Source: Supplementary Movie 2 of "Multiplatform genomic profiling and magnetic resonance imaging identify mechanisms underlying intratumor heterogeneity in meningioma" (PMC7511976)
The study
The authors profile spatially separate samples from human meningiomas, derive cell lines from some of them, and grow these lines in 3D coculture with human cerebral organoids to study how meningioma cells behave in a tissue-like environment.

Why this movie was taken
It is part of the basic description of the coculture model, with no drug or gene knockdown. Red: M13C cells, a line from a WHO grade III human meningioma, labelled with the red fluorescent protein mScarlet. Green: the organoid, made of astroglial cells differentiated from human pluripotent stem cells (WTC11) and labelled with mGFP. About 2,000 meningioma cells were added to an organoid seeded from 7,000 cells. Single panel, live spinning disc confocal, 10x objective. The methods state one image every 5 min for 36 h, starting when coculture began; the 430 frames fit this. No clock or scale bar is printed in the frames shown.

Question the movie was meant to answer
How do these meningioma cells behave over time when placed with a cerebral organoid, and how do they interact with it?

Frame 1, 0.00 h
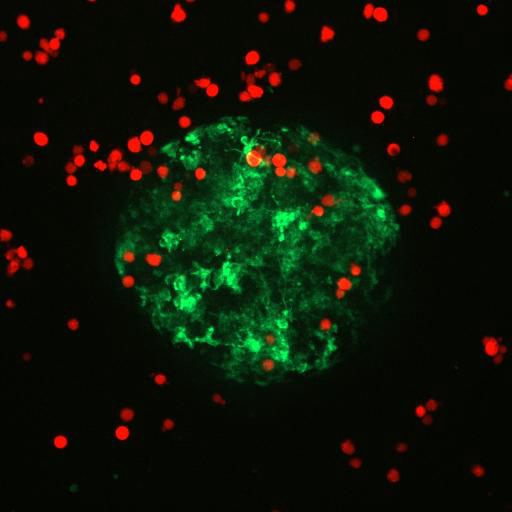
The system pairs a malignant meningioma line with a ball of human astroglia, a stand-in for the brain surface that these tumours press on and, at grade III, can invade. Meningiomas arise from the meninges, probably from arachnoid cap cells, and are known to bind strongly to one another through cadherins and desmosomes. The movie therefore asks whether M13C cells prefer each other or the glia, and whether they stay on the surface or enter.

At the start, the M13C cells behave as a freshly dissociated suspension. Nearly all are smooth spheres without protrusions, as expected when cortical tension sets cell shape and adhesions have not yet formed. Many are single, while others sit in loose groups of two to about six, which could be early cohesion, incomplete dissociation or chance settling.

The astroglia already form a compact, cohesive tissue about twenty tumour-cell diameters across. Their mGFP outlines rounded cell bodies and fine processes, some extending near the tumour cells, consistent with a membrane-targeted label and glial morphology. The signal is uneven, probably reflecting differences in expression, cell packing and depth.

Roughly twenty M13C cells overlap the organoid, still round. They have most likely just landed on it; this view cannot separate cells lying on the surface from cells inside, so overlap is not yet evidence of attachment or invasion.

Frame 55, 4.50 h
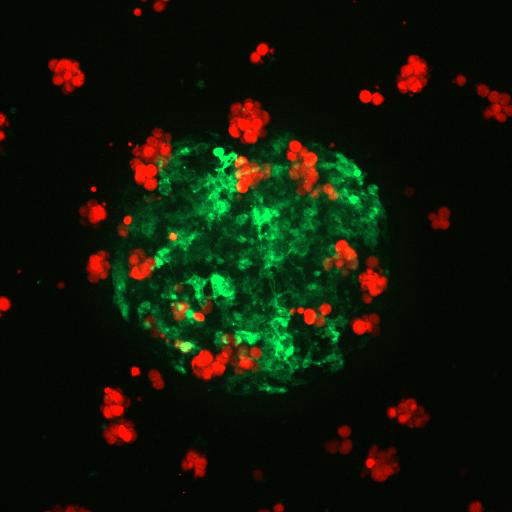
The M13C cells are sorting themselves into aggregates faster than they engage the glia. Within the first 45 minutes many singles join into chains and loose groups; over the next hours these draw in and fuse into grape-like clusters of roughly ten or more cells, both on the organoid and away from it. Clustering in open medium shows that glial contact is not required. Members stay individually round, so they adhere without yet flattening against one another, probably through early cadherin contacts before actomyosin compaction. Passive settling and collision likely bring them together, since no crawling protrusions are visible.

More tumour cells now lie on or beside the organoid, mostly toward its rim, and one large cluster reaches its edge between 3.75 and 4.5 h. Another stays beside the same branched glial cell from about 0.75 h, suggesting real attachment, although resting there is possible. The glial ball keeps its size and outline, and nothing yet demonstrates invasion.

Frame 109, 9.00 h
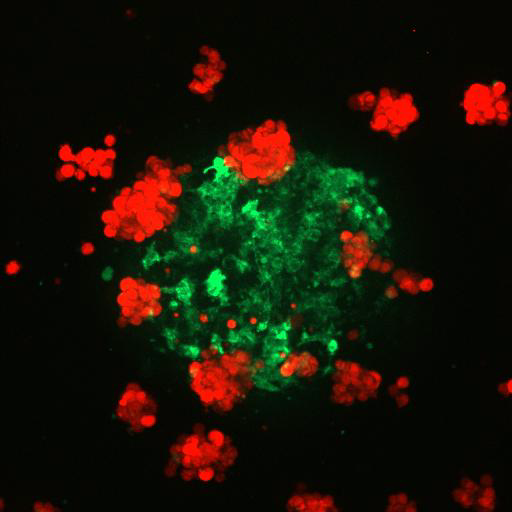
The M13C clusters are now fusing with one another into a few large masses on the organoid's rim, while its centre loses nearly all its tumour cells. On one flank, neighbouring clusters join stepwise between 5.25 and 8.25 h. At the top, three clusters meet from about 6.75 h and round up into one mass by 9 h, as expected when cadherin adhesion and cortical tension minimise exposed surface. Cell outlines blur in the cores, probably early compaction, although overlapping signal would look similar.

Clusters arriving from the medium feed this growth, so settling or a curved well may also gather them at the rim. The cluster beside the branched glial cell joins the top mass yet remains next to that cell, strengthening the case for attachment. The sharp separation from glia fits stronger tumour–tumour than tumour–glia adhesion. The few small, round singles left over the glia do not show invasion.

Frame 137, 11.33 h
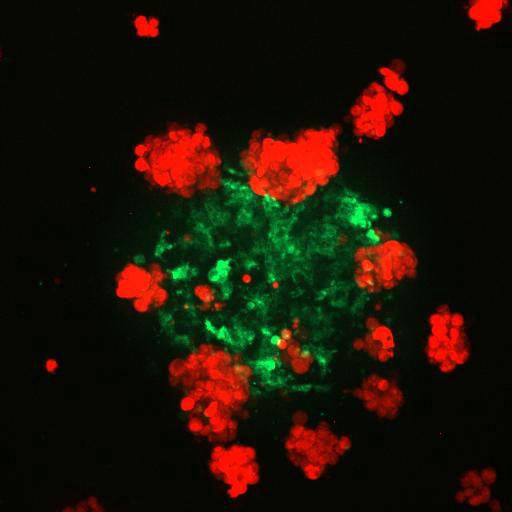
The M13C clusters keep coalescing around the glia like droplets: contact is quick, rounding slower. One flank mass absorbs a neighbour by 9.42 h and is nearly spherical by 10.58 h. The top mass gains one cluster by 9.75 h and another by 10.17 h, then smooths into one broad body, its cell outlines partly lost. The lower clusters join by 10.17 h, while two on the opposite flank touch by 10.58 h and merge by 11.33 h. Cadherin adhesion and cortical tension could drive this rounding. Free clusters travel a cluster width or more in about 20 minutes, probably too fast for crawling, so settling or medium flow likely delivers them.

The top mass now covers the branched glial cell's position. Glial signal overlaps its lower edge, and a glial strand meets it from 10.17 h, suggesting adhesion, although stacking in depth could mimic this. Between about 10.9 and 11.33 h the glia turn roughly 12° clockwise and shift by about two cell diameters, and the rim masses move with them. This shared motion lowers the glial margin under the top mass and is a first sign of mechanical linkage. Small M13C groups persist over the glia without clear invasion.

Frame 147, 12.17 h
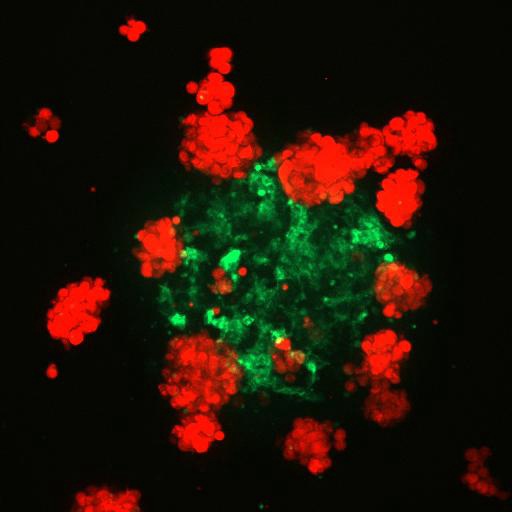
The glia and the M13C masses on their rim turn together again, strengthening the case that they are mechanically linked. Glial landmarks and the attached masses shift clockwise by a further 12° or so, mostly after 11.75 h, while the lowest cluster, just off the rim, stays nearly in place. A nearby free group drifts the opposite way, arguing against one swirl of medium carrying everything. Uneven loading, collisions or local flow could drive the rotation.

M13C cells keep recruiting. The cluster beside the top mass bridges to it by 11.75 h and carries a second cluster with it, forming an arm; another arrives beside this arm by 12.17 h. New clusters dock on the neighbouring mass from 12.00 h, and an arrival joins the flank group by 11.58 h. These arms have not rounded up, so adhesion still outpaces compaction. Glial outlines are clearer between the two upper masses, possibly turned into view, and invasion remains undemonstrated.

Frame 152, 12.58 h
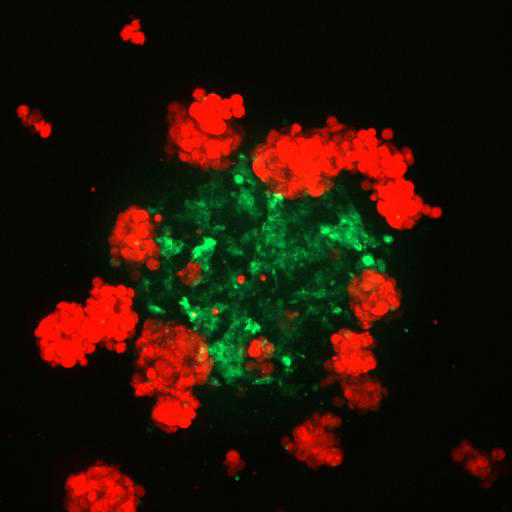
M13C recruitment now works largely cluster by cluster. A large free cluster meets a newcomer by 12.42 h; within five minutes their boundary disappears, and by 12.58 h the pair abuts the lower flank mass, although fusion there is unclear. Near the top, the neighbouring cluster joins the broad mass's arm by about 12.42 h, making a curved tumour bridge along the glial rim. The other top mass's chain tips onto it in about 25 minutes, shortening too fast for compaction alone. Weak junctions probably act as hinges, though the folded cells may simply lie above the mass.

The glia and rim masses move sideways together by about two cell diameters and turn only about 3° further, while small specks stay fixed, ruling out stage drift. This strengthens the case for attachment. The lowest cluster again stays behind, as does one round single that had overlapped the glia: it is probably not bound, showing that overlap alone is poor evidence of invasion. A small group nearby does travel with the glia, so it is probably attached, at unknown depth.

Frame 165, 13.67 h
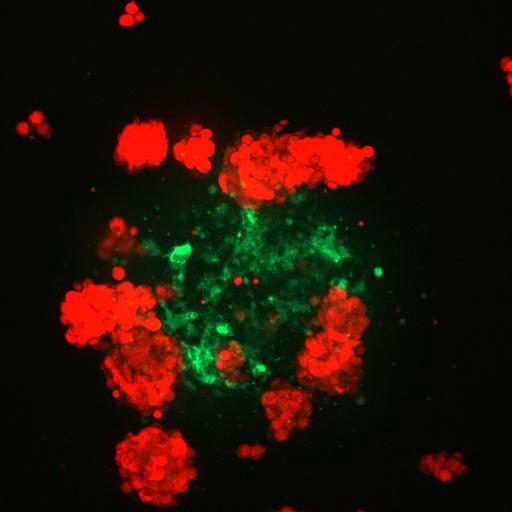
The M13C cells are turning their chained clusters into compact bodies, as expected once fresh junctions strengthen and actomyosin pulls on them. The hanging arm of the top mass swings up by about 13.17 h and shortens, leaving a stout bar by 13.67 h. On the opposite flank, separate clusters touch by 13.17 h and become one two-lobed mass. The free pair rounds into a single body and spreads its contact with the lower flank mass, although fusion there is still unproven.

The glia shift sideways by roughly half a cluster width while debris stays fixed. A glial strand keeps meeting the travelling top mass, further supporting attachment. The lowest cluster, left behind earlier, now closes on the rim.

Two other rim clusters lose most of their visible cells, one fading and then partly reappearing. No scattering is seen, so tilting out of the imaged depth is likelier than death or invasion. The glia change as well: their mGFP dims by about a tenth, the lit area draws in from the rim and small mGFP specks appear around it. Tilting, bleaching or shedding could each contribute. A large cluster appears beside one faded cluster by 13.67 h; whether it is a newcomer or the lost portion is unclear.

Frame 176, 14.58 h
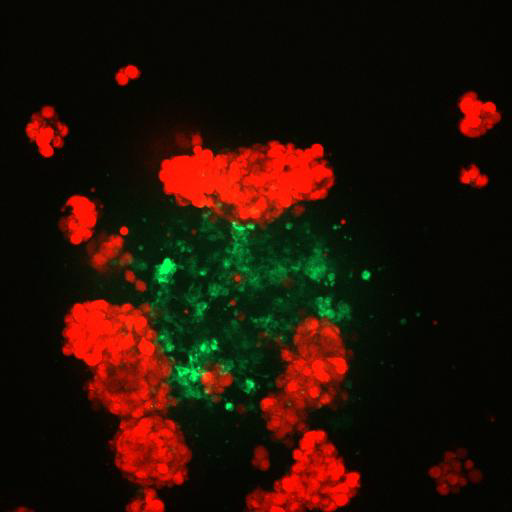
The M13C aggregates are linking into a shell of large masses around the glia, with tumour–tumour adhesion still leading. Near the top mass, two clusters join by about 14.00 h, touch it around 14.17 h, and form one continuous bar by 14.58 h. The bar is much shorter than its parts laid end to end, so they have folded together, overlapped or begun compacting. The lowest cluster reaches the flank mass around 14.25–14.42 h, and the opposite flank's two groups become continuous. A free cluster enters and reaches the dim rim cluster within about ten minutes, fitting passive transport rather than crawling. That dim cluster sharpens again, favouring a focus change over death.

The brightest glial cell extends spiky processes by 14.17 h, then looks compact by 14.58 h. This suggests actin-driven remodelling, although injury or tilting could look similar. The glia again shift with their attached masses and the small overlying group, while one overlapping single stays put. Invasion remains undemonstrated.

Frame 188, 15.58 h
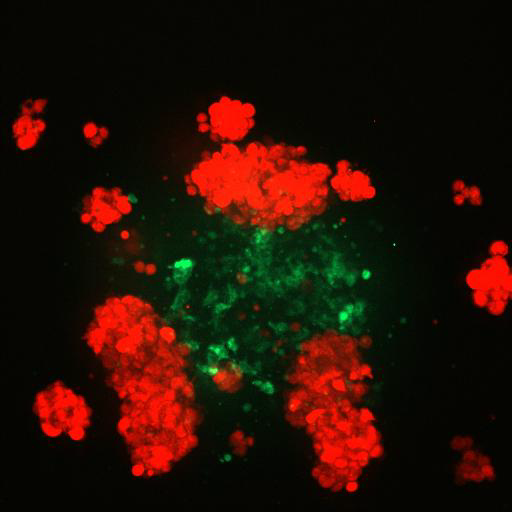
The M13C shell is consolidating: clusters that had only touched are becoming continuous bodies. The top bar loses about a tenth of its length by 15.08 h and about 14% by 15.33 h, becoming an oval. On both flanks, the lower clusters join the rim masses by about 15.25–15.42 h and draw upward into columns, losing their necks. This strengthens the case for fusion on the flank where it was unproven. A few cells there now look angular or crescent-shaped, probably deformed by neighbours as junctions and actomyosin tension build.

Recruitment continues, with one cluster crossing to the top mass's side and another dropping onto its outer edge by 15.58 h.

The glia shift sideways with all three masses, and the strand still meets the top mass, whereas one round glial cell beside the organoid stays put, so it is probably shed. The glial mGFP dims by roughly another tenth, which bleaching, tilting or loss of glia could explain. The brightest glial cell elongates again after 15.25 h, which fits remodelling or tilting more than death. Tumour cells still show no clear invasion.

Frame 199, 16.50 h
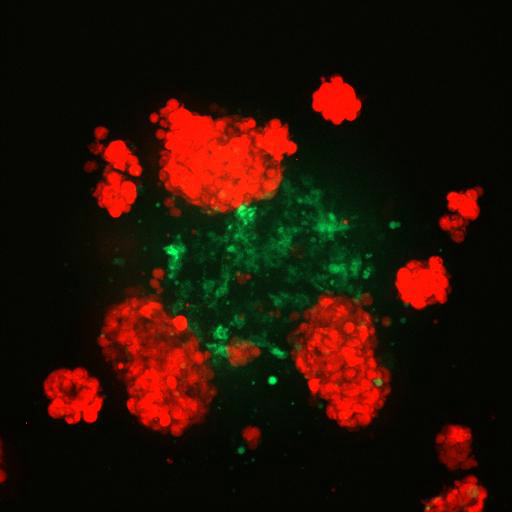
The M13C shell is now both recruiting and compacting. The outer cluster meets the top mass by 15.75 h and broadens its contact until the boundary is lost by about 16.17 h; the side cluster also joins, and a short chain docks on the outer edge by 16.33 h. Both flank columns become shorter and stouter, losing roughly 15% of their length, which fits tension rounding them up, although tilting may contribute. Beside the glia, small groups collect into a two-cluster chain, so aggregation continues off the rim too.

The glia and their three masses turn about 6° clockwise until about 16.1 h, then roughly 15° counterclockwise, while debris stays fixed. This reversal argues against steady one-way rotation and fits changing loads or flow. The strand stays joined to the top mass, and the small overlying group travels along. One flank mass passes over a stationary mGFP-positive body, so their overlap is not engulfment. Invasion remains undemonstrated.

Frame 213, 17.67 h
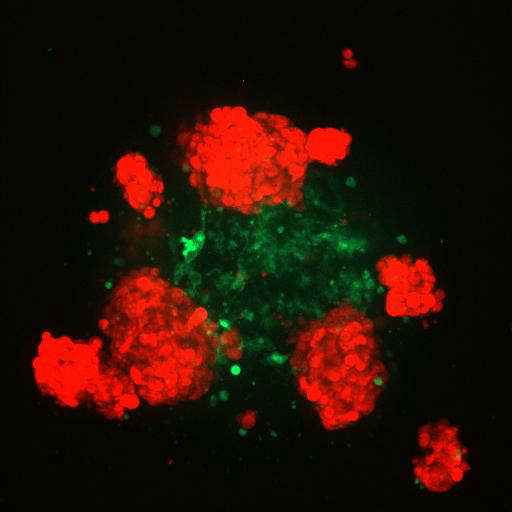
M13C cells keep recruiting cluster by cluster while older masses round up. Beside one flank mass, a large cluster arrives by 16.67 h and joins a smaller neighbour around 17.08–17.25 h, as that neighbour reaches the mass. By 17.50 h the large cluster has swung inward, with the smaller one as a hinge, shortening the chain too quickly for compaction alone. The host mass becomes broader and rounder, consistent with junction growth and cortical tension, perhaps aided by tilting. The top mass smooths over its earlier arrivals and touches another cluster by 17.50 h, though a neck remains. Off the rim, several groups merge into single bodies.

The glia and their masses turn about 10° clockwise, reversing again and carrying the overlying tumour group along. The brightest glial cell lengthens, then shows a thin process toward the top mass by 17.67 h, probably remodelling or a tether under tension. The former bright contact there is no longer distinct, perhaps covered or out of focus, so that evidence for attachment weakens. Invasion remains undemonstrated.

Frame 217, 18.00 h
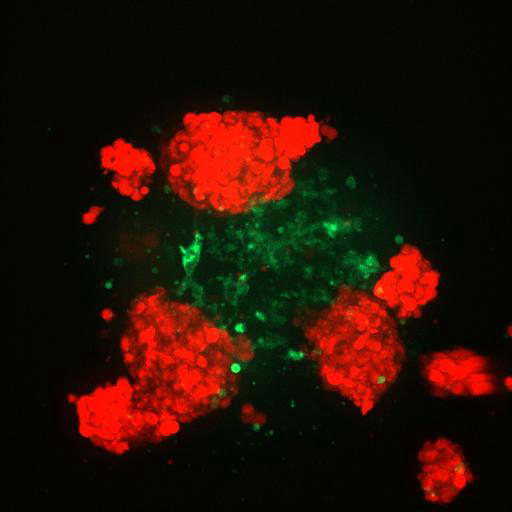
M13C cells are turning hinge-like contacts into broad ones. Beside the flank mass, the small hinge cluster loses its notch with the host by about 17.92 h, and the large cluster it carries swings further round. The top mass's neighbour also loses its neck by 17.92 h, consistent with junctions spreading along the contact, although tilting may exaggerate both changes. A two-cell group drifts about six cell diameters and docks on that neighbour's outer edge by 17.92 h, too fast for likely crawling.

The glia and their three masses turn roughly 10° counterclockwise, reversing again. This turn carries the other flank mass toward a nearly stationary rim cluster until they touch or overlap, so organoid motion can itself promote encounters; fusion is unproven. One round M13C single is left behind, so it was probably never bound. A new cluster enters beyond that flank, smeared by rapid movement during acquisition.

The glial process toward the top mass fades, leaving the tether idea unsupported. Invasion remains undemonstrated.

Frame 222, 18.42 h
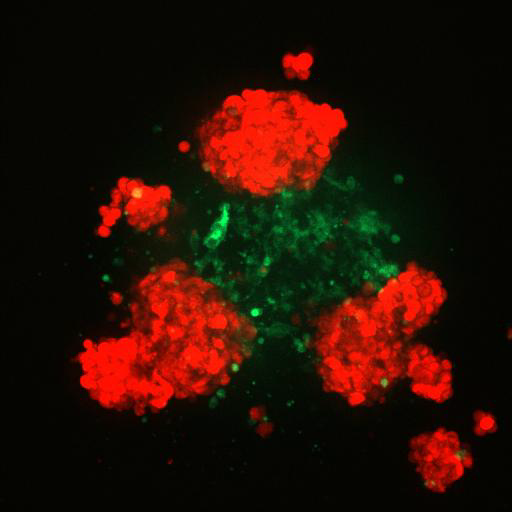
M13C cells are docking and folding in their newest arrivals. The fast incoming cluster reaches the flank mass around 18.25 h, then pivots about its contact until it lies alongside by 18.42 h: a small contact again acts as a hinge. The rim cluster touched earlier broadens its junction and travels with that mass, making true attachment likelier than overlap, although a notch remains. The top mass is now a nearly smooth oval with one corner left from its last neighbour, consistent with continuing tension-driven rounding. Beyond it, a cell pair and a small group link into a chain by 18.25–18.33 h, which folds onto a free cluster by 18.42 h.

The glia and their masses turn roughly 8° clockwise, reversing once more. One M13C cell overlying the top mass stays fixed and is uncovered as the mass moves off, so overlap does not prove tumour–tumour adhesion either.

The brightest glial cell briefly slims, then thickens, through remodelling or tilting. Invasion remains undemonstrated.

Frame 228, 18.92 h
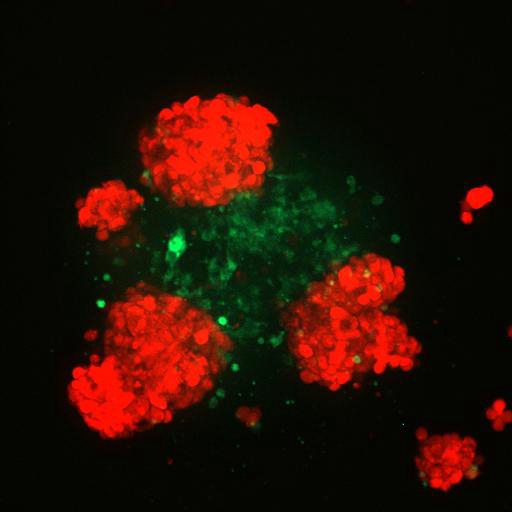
M13C masses are absorbing their latest arrivals and rounding up. The free group above the top mass docks by 18.50 h and sinks into its outline by about 18.75 h, and that mass becomes nearly as tall as it is wide. On one flank, the side cluster swings in and its gap with the host closes by 18.83–18.92 h. On the other, the pivoted cluster is now a broad lobe. Spreading junctions and cortical tension fit this, though turning may exaggerate it. The free cluster near the top folds its chain in by 18.58 h. As it drifts off, a round mGFP cell that overlapped it is left behind, so that was not uptake.

After 18.67 h the glia and their masses shift and turn about 10° counterclockwise, another reversal. A thin glial strand travels with the top mass's edge, modestly restoring evidence of attachment there. The brightest glial cell, forked at 18.58 h and then slender, looks compact by 18.92 h; this coincides with the turn, so tilting rivals retraction. Invasion remains undemonstrated.

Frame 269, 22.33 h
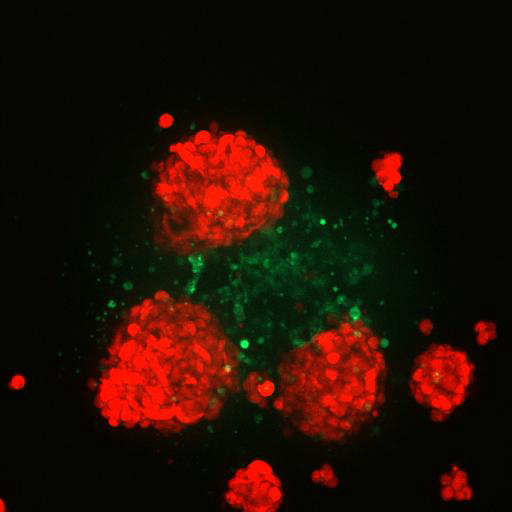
The M13C shell has passed from lobed to compact, with rounding now catching up with docking. One flank mass closes its notch by about 20.08 h and is nearly smooth by 20.67 h. The top mass gains the cluster beside it by 19.50 h, draws it in as a tail by 20.08 h and is a broad oval by 22.33 h. The other flank mass takes in two further arrivals, the second joining by 20.67 h and losing its neck by about 22.33 h. Strengthening junctions and cortical tension fit these hour-scale changes.

The three masses draw together: the flank mass that took the arrivals ends about 17–19% closer, centre to centre, to each of the other two. Pulling, tumour growth or tilting could explain this.

The glia lose their continuous outline. Their mGFP dims by about 15%, and separate round mGFP bodies become clearly more numerous around them. Shedding, death or compaction could do this, and bleaching may add to the dimming. The brightest glial cell becomes a thin, beaded strand in the narrowed gap, possibly stretched or damaged. One docking group carries mGFP-positive material onto its host by 21.17 h, probably shed glia, so mixed signal there need not mean invasion, which remains undemonstrated.

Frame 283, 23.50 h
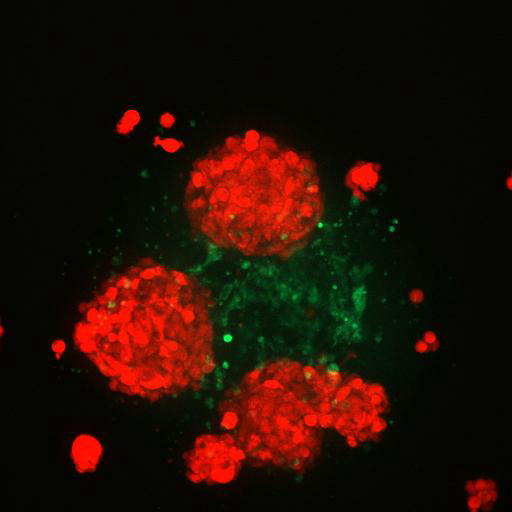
The M13C shell is gaining another round of cells on one flank while its older masses finish rounding. The outer side cluster meets that flank mass between about 22.75 and 22.92 h, then broadens its contact. The cluster below abuts it by 23.50 h, with fusion unproven. The small group in the gap between the flank masses is no longer separate by about 22.92 h. The top mass loses its hollow lower corner and becomes nearly circular, consistent with cortical tension, though turning may help.

The glia and masses turn about 20–25° clockwise in two steps, with a slight return near 23.08 h, while debris stays fixed. Spacing between the masses barely changes, so gathering has paused. The glial strand swings with the top mass and still meets it, supporting a real link.

A single M13C cell beside the top mass, round at 22.92 h, becomes angular by 23.08 h and then a spindle, with one process splayed at its tip by 23.33 h. It is the first free tumour cell seen to protrude clearly, so these cells can extend processes actively without joining a mass. Invasion remains undemonstrated.

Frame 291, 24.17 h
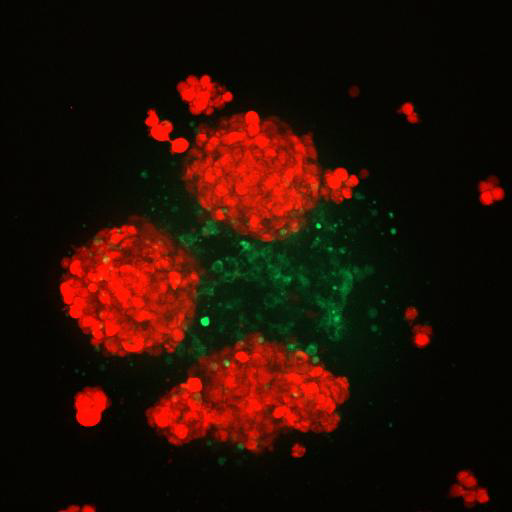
The M13C shell is fusing its latest recruits, and three clusters on one flank now form a single elongated body. The cluster whose fusion was unproven travels with its host, and their contact broadens from about 23.75 h until little notch remains by 24.17 h, as expected if junctions spread. The neighbouring mass takes in a single by about 23.75 h and rounds off its tapered end, probably through cortical tension. A group approaching the top mass touches it by about 23.83–23.92 h, while a larger cluster arrives nearby without joining.

The spindle-shaped cell withdraws its first process by 23.58 h, extends another from its opposite end toward the top mass between 23.67 and 23.83 h, then rounds and links by a thin neck to the cells behind it by 24.00 h. Such switching favours active, reversible protrusion over passive drawing-out.

The glia and masses turn about 6–9° clockwise while debris stays fixed. The gap spanned by the glial strand narrows and the strand shortens, consistent with pulling or tilting; one free cluster drifts similarly, so flow may contribute. One flank mass covers a stationary mGFP body, which is overlap, not uptake. Invasion remains undemonstrated.

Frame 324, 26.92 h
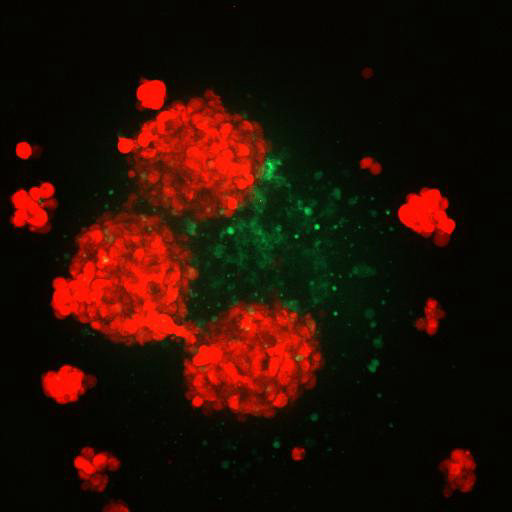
The M13C masses are drawing together again, so the pause in gathering has ended. The top mass moves around the rim until its edge meets or overlaps one flank mass, while the other flank mass moves closer. Because their spacing changes, this is not simple rotation of a rigid body; tumour-driven pulling, yielding glia and tilting are all possible.

The elongated flank mass shortens steadily from about 1.9 times as long as wide to about 1.3 times, as expected under cortical tension with cells rearranging. Its neighbour takes in a cluster between 25.50 and 26.00 h. That cluster briefly puts out a thin process with a rounded end at 26.25–26.42 h, and from 26.50 h its cells spread along the host's surface and taper toward the other flank mass, reaching it by about 26.6 h with a frayed, changing tip. This looks like active protrusion, with stretching a possible contributor; fusion is unproven. Another cluster docks by about 26.7 h.

The glia now lie off-centre, and their strand across the narrowed gap is no longer distinct. A bright glial patch beside the top mass may be compacted or newly uncovered. Invasion remains undemonstrated.

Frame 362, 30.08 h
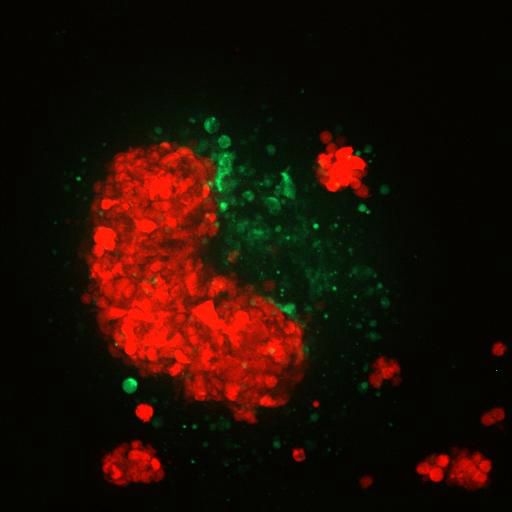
The three M13C masses fuse into one crescent around one side of the glia, the endpoint that tumour–tumour adhesion has been driving toward. The tapered bridge between the flank masses thickens by 27.42–28.00 h, and their junction is broad by 28.50 h, resolving its unproven fusion. The top mass meets its neighbour around 28.00 h. A free cluster docks in their cleft by 28.50 h and fills it as the contact widens. A seam remains at 29.58 h but is largely lost by 30.08 h, and the joined chain is about an eighth shorter end to end than at 27.4 h. Spreading junctions and tissue tension fit this, with tilting a possible contributor. Many cells now look angular or elongated, suggesting load across the junctions.

The crescent has not rounded up, perhaps because glia occupy its hollow or fusion is recent. Glial signal sharpens along its inner edge, possibly through compression or adhesion. Round mGFP cells appear outside the ball, probably shed, viability unknown. The tumour–glia boundary stays sharp, so invasion remains undemonstrated.

